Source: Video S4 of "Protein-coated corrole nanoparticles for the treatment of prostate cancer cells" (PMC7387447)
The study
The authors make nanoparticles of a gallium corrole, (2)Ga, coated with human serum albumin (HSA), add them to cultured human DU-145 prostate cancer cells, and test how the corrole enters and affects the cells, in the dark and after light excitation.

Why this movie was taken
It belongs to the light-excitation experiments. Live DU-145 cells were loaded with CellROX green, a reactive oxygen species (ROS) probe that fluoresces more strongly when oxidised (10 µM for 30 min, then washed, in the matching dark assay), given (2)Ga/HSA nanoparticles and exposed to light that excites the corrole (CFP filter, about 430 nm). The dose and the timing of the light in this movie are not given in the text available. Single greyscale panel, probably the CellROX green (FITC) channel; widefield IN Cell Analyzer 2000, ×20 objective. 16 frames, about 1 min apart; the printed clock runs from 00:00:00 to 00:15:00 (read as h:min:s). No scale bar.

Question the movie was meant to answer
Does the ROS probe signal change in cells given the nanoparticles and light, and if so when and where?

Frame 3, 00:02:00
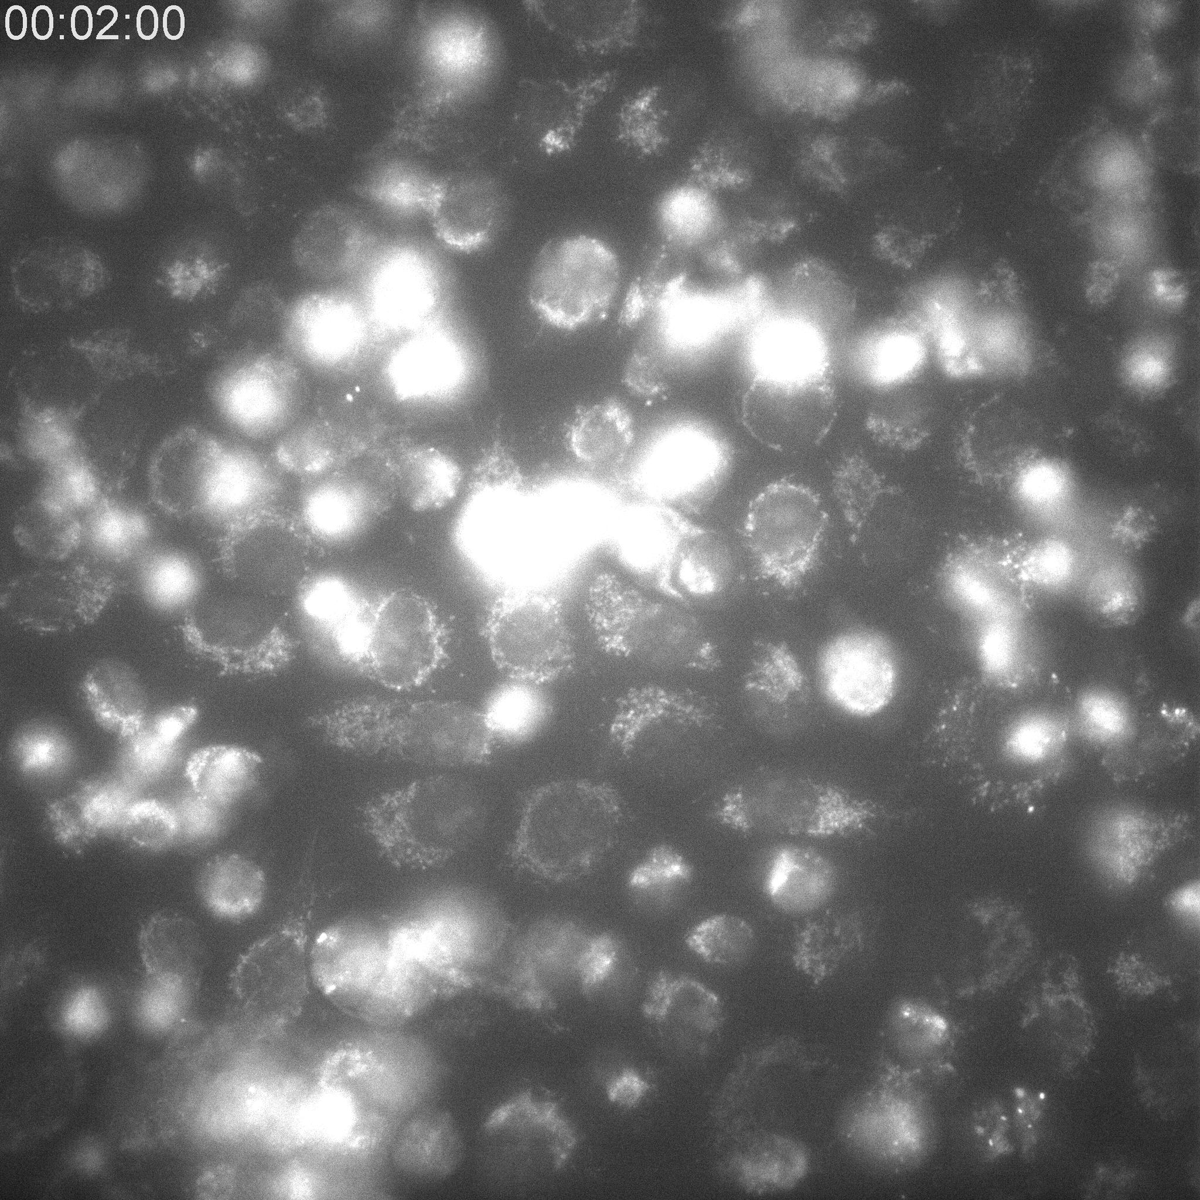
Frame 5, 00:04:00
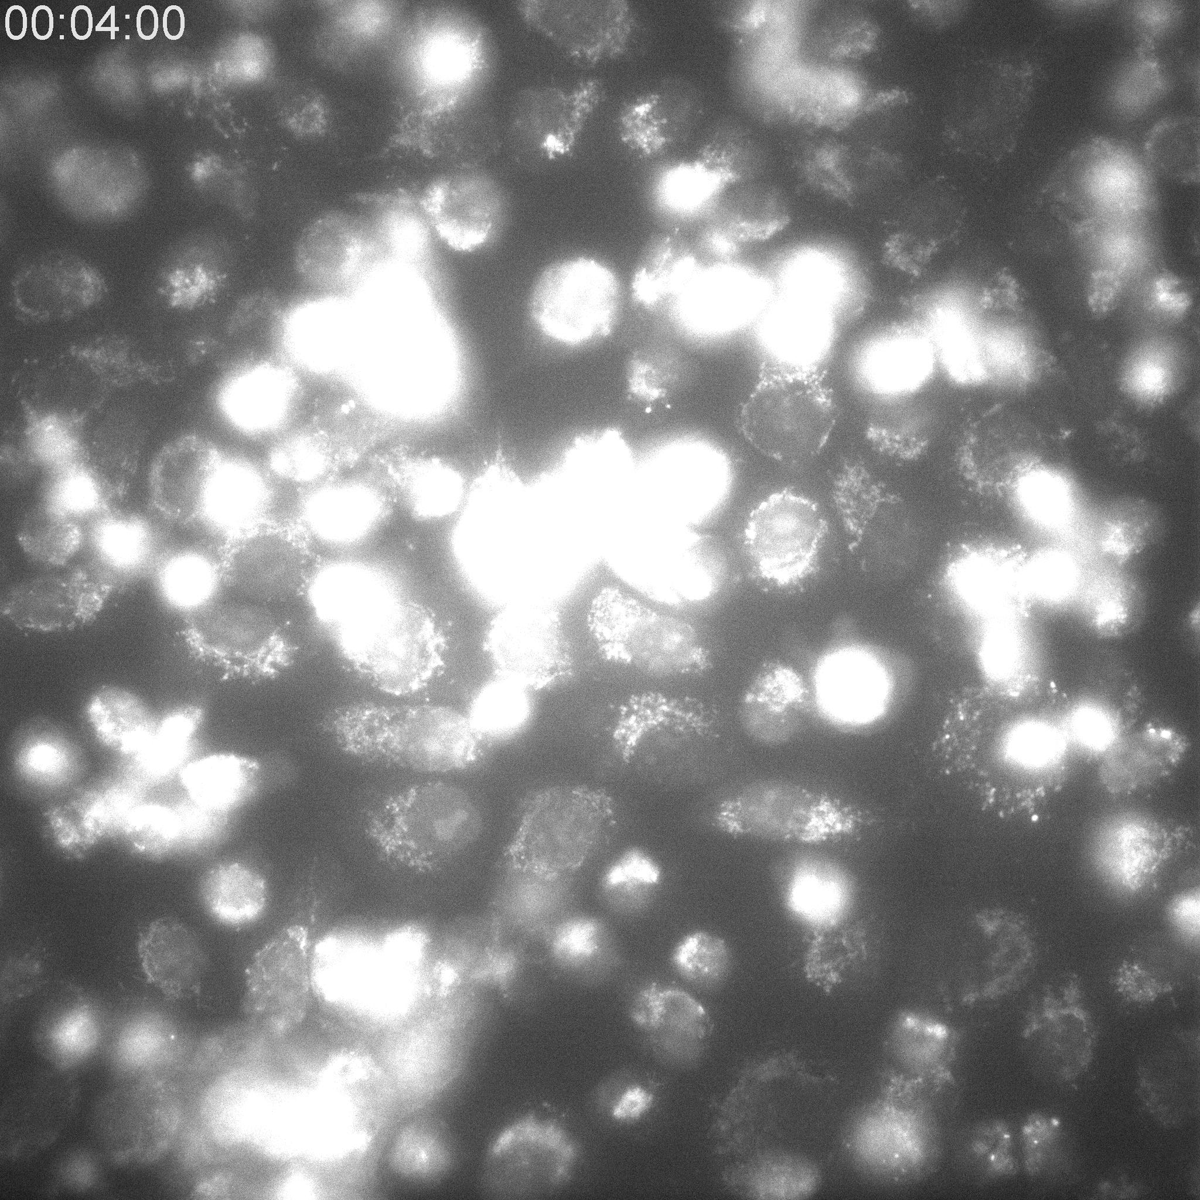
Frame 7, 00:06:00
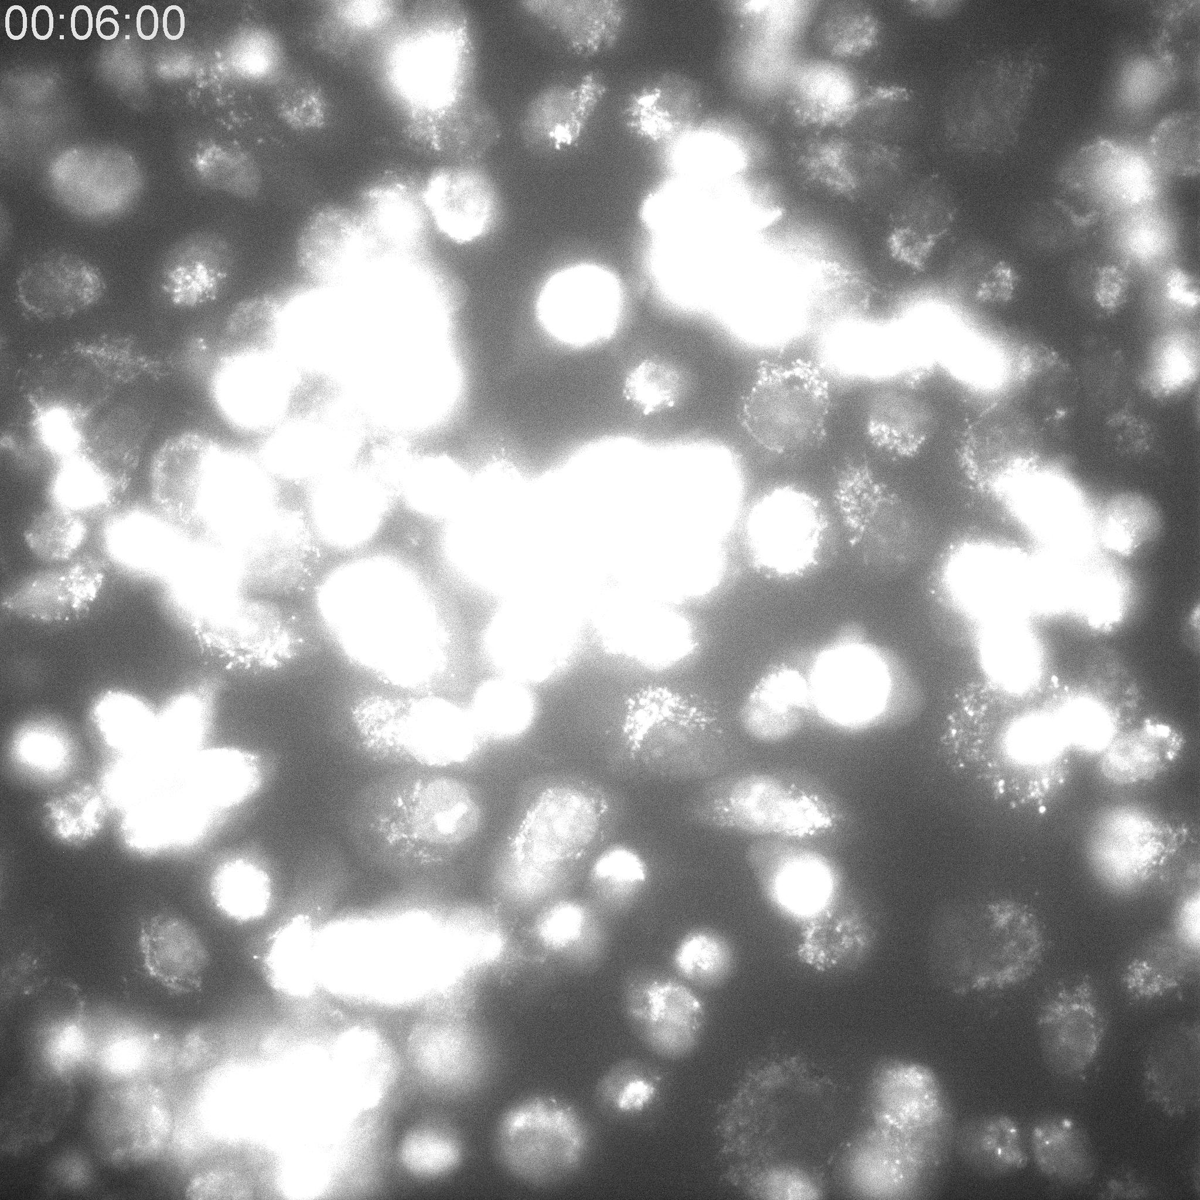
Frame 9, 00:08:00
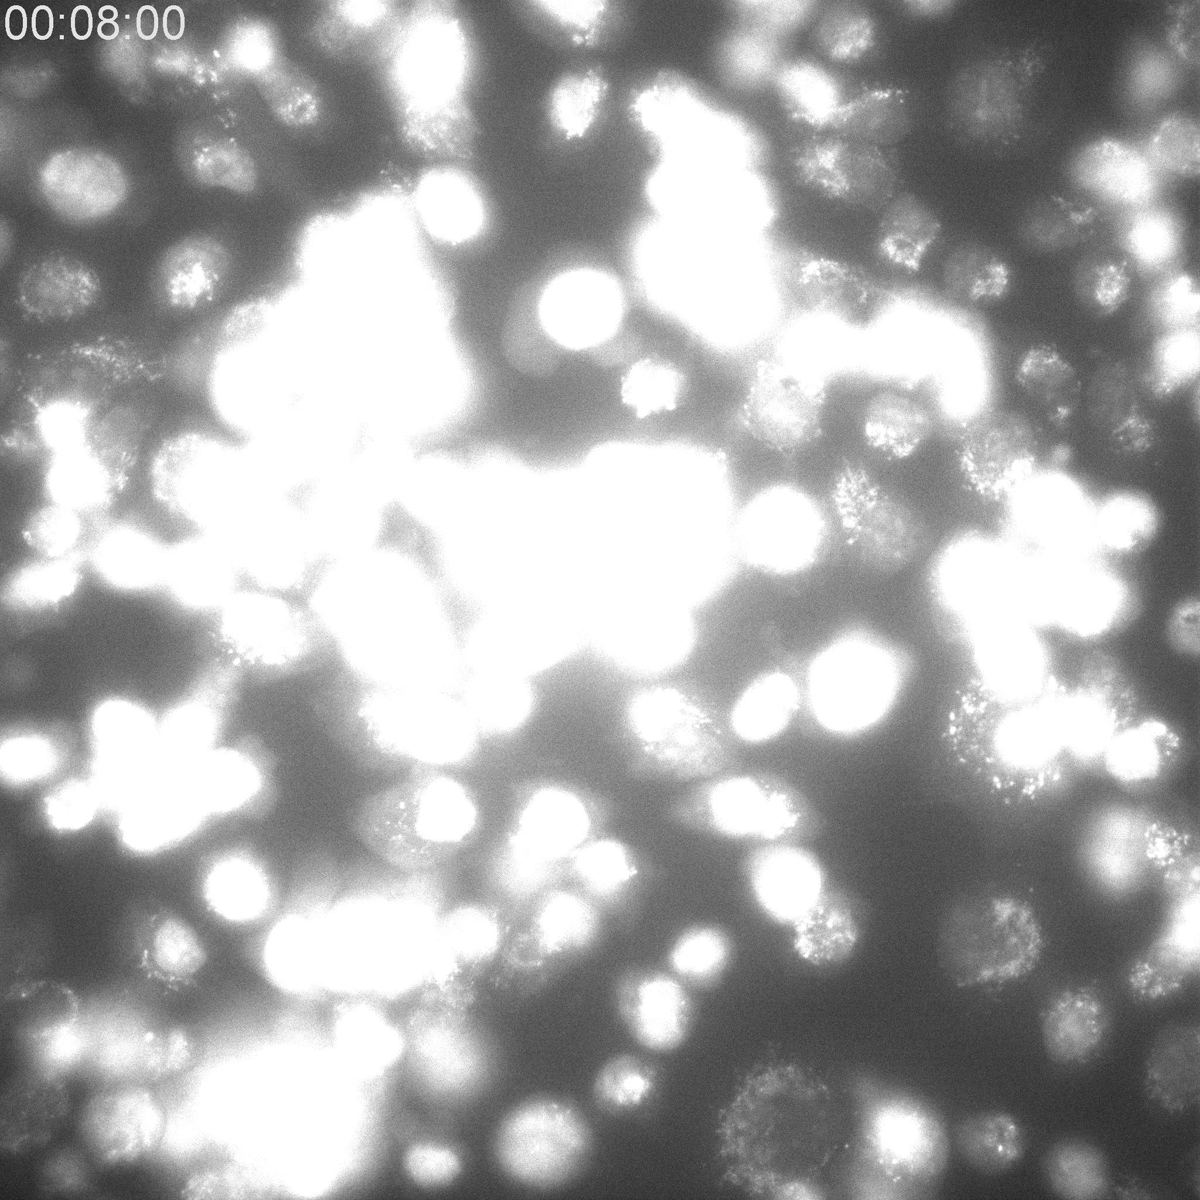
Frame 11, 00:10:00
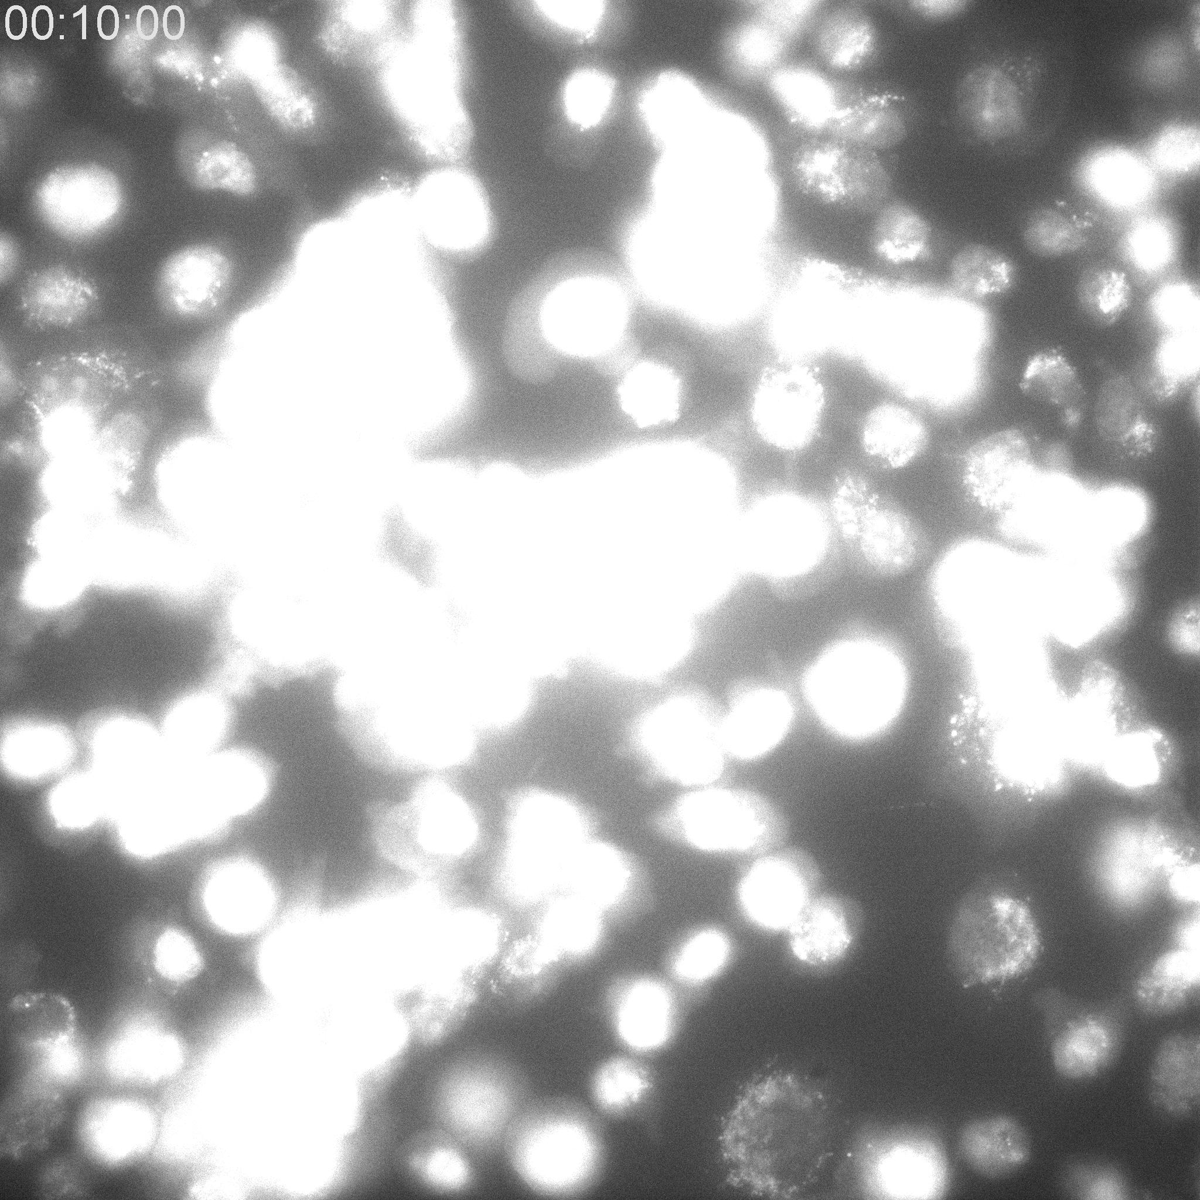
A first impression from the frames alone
Probe fills the nucleolus, then the nucleus, then the grains dissolve: a repeatable order inside one flat cell. Seen: a compact, perhaps two-lobed body stands out inside the nucleus from 00:03 and is much brighter by 00:06. The whole nucleus saturates by 00:08 with a sharp edge while separate mitochondria-like grains remain. The grains then give way to a smooth haze by 00:10. Established: oxidised CellROX green binds DNA. Inference: probe oxidised in the cytoplasm may move to nucleic acids, with mitochondrial failure releasing the rest, or the nucleus or nucleolus may become more permeable or exposed to the dye. That the nuclear rise comes before visible grain loss argues against wholesale mitochondrial release as its first cause. The nuclear signal may be a relocation readout rather than local ROS.

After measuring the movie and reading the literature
ROS dye enters nuclei before mitochondrial grains vanish
In light-treated cancer cells given the nanoparticles, nuclei began to brighten with an oxidation dye several minutes before the mitochondria-like grains faded (6 of 8 hand-picked cells; the other 2 kept their grains), and one clear cell shows its nucleolus-like body and the rest of its nucleus brightening together rather than one after the other.

The tests that would decide the mechanism (nucleolar marker, potential dye, nucleus-targeted ROS sensor, pre-oxidised dye) are not in these files. What follows is about timing in one field.

The movie shows DU-145 cells with CellROX Green, corrole nanoparticles and 430 nm light. At the start the dye marks perinuclear, mitochondria-like grains and the nuclei are dark. In the target cell a two-lobed, nucleolus-like body appears, the nucleus brightens, and grains later give way to haze.

The claimed first step came out against the reader. In the target, nucleolus-like body and nucleoplasm rise nearly in parallel (0.40 against 0.34 of the frame-6 value at frame 4; 0.65 against 0.59 at frame 5). The body is simply brighter, by 2.5 to 29 grey levels over frames 1-6. The later 'whole nucleus fills' impression is largely clipping: 10, 66 and 88% of nuclear pixels at frames 7, 8 and 9. An automatic test for such a body was clean only in this cell, and drifted in HSA controls too; by eye two more cells have compact spots.

The second step holds better. Nuclear onset came before grain loss in 6 of 8 hand-picked cells, by 5-8 frames; the other 2 kept their grains to frame 12. Only the target is free of overlap, glow or clipping in the grain measurement. There, texture grows to frame 6 and falls by frame 9, although grain area begins to shrink at frame 6, while the nucleus is rising most steeply. In HSA + light none of 4 nuclei rose. In the dark with nanoparticles, 4 of 4 nuclei brightened without resolved grains, so a visible grain stage is not required.

The best, untested, reading is continuing oxidation with nucleic-acid-binding dye loading the nucleus, helped later by mitochondrial and membrane failure. Wholesale release from grains is unlikely as the first cause, since grains brighten early, but quenching could hide loss. Local nuclear oxidation is not excluded. The paper's depolarisation data are from 4 h in the dark.

Fig S5 shows this field and plots nuclear-centre signal. Its legend calls the probe mitochondrial, the video legends nuclear, and the text never mentions the nucleolus. The nearest known case is BT-Ir, which moves from mitochondria to nucleoli under light; potential-driven dyes do the same, and DNA binding of CellROX Green is established. What is left is a small new case and a caution about nuclear CellROX readouts.

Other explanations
(1) Oxidant in or reaching the nucleus, oxidising dye there: about 20%. For: nuclear rise from frames 2-3; dark nanoparticles give nuclear signal without resolved grains. Against: the paper's uptake account is plasma membrane binding and then entry into cells, with no evidence of nuclear corrole in the passages read. Not excluded. (2) Late permeability or chromatin/nucleolar exposure raising binding: about 15%. For: sharp compact nucleus and altered cell edge by frames 8-10. Against: the rise starts while shape looks intact; explains the late step only. (3) Out-of-focus cytoplasm, neighbour glow, clipping or focus jitter: about 5% for the target's nuclear signal, more for (985,945), (820,1120), (795,412) and (455,728). Against in the target: local unsaturated two-lobed contrast growing every frame to frame 6, and flat HSA nuclei. Clipping does explain most of the apparent nucleolus-then-nucleus order.

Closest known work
Nearest: PMC8061408 (opened, passages). Under 405 nm light the cationic dye BT-Ir leaves mitochondria and lights nucleoli. Same: light, mitochondria-to-nucleolus direction, nucleic-acid turn-on. Differs: BT-Ir is the photosensitiser, and its mitochondria dim as nucleoli light, whereas here grains first brighten. PMC9599583 (opened): PQ moves reversibly to nucleoli as potential falls; not a ROS probe. PMC8159538 (opened): IVP-02 moves to the nucleolus after CCCP; H2O2 gives strong nucleoli; not a ROS probe. PMC13407569 (opened): CellROX Green signals at DNA in nucleus and mitochondria; no time order or nucleolus in passages read. PMC9965410 (opened): lysosome-to-mitochondria relocation under light; less close. Left as new: only the time order for CellROX Green in this setting, with a nucleolus-like body clear in one cell.

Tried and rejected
Whole-frame drift was unreliable because brightness changes strongly. The first local registration fell to correlation 0.26 at frame 8; frame-to-frame tracking kept the target at 0.72-0.87 but dropped to 0.39 in (820,1120) and 0.47 in (672,762). Fixed circles failed for (800,808) and (1000,1110). The automatic nucleolus spot test failed to generalise and is biased, since it picks the brightest spot and also drifts in HSA controls; the p95-p50 contrast was dropped for the same reason. The grain box of (672,762) and (455,728) clips or is swamped late, so their loss frames are weak. My first draft's 'several cells' is replaced by counts.

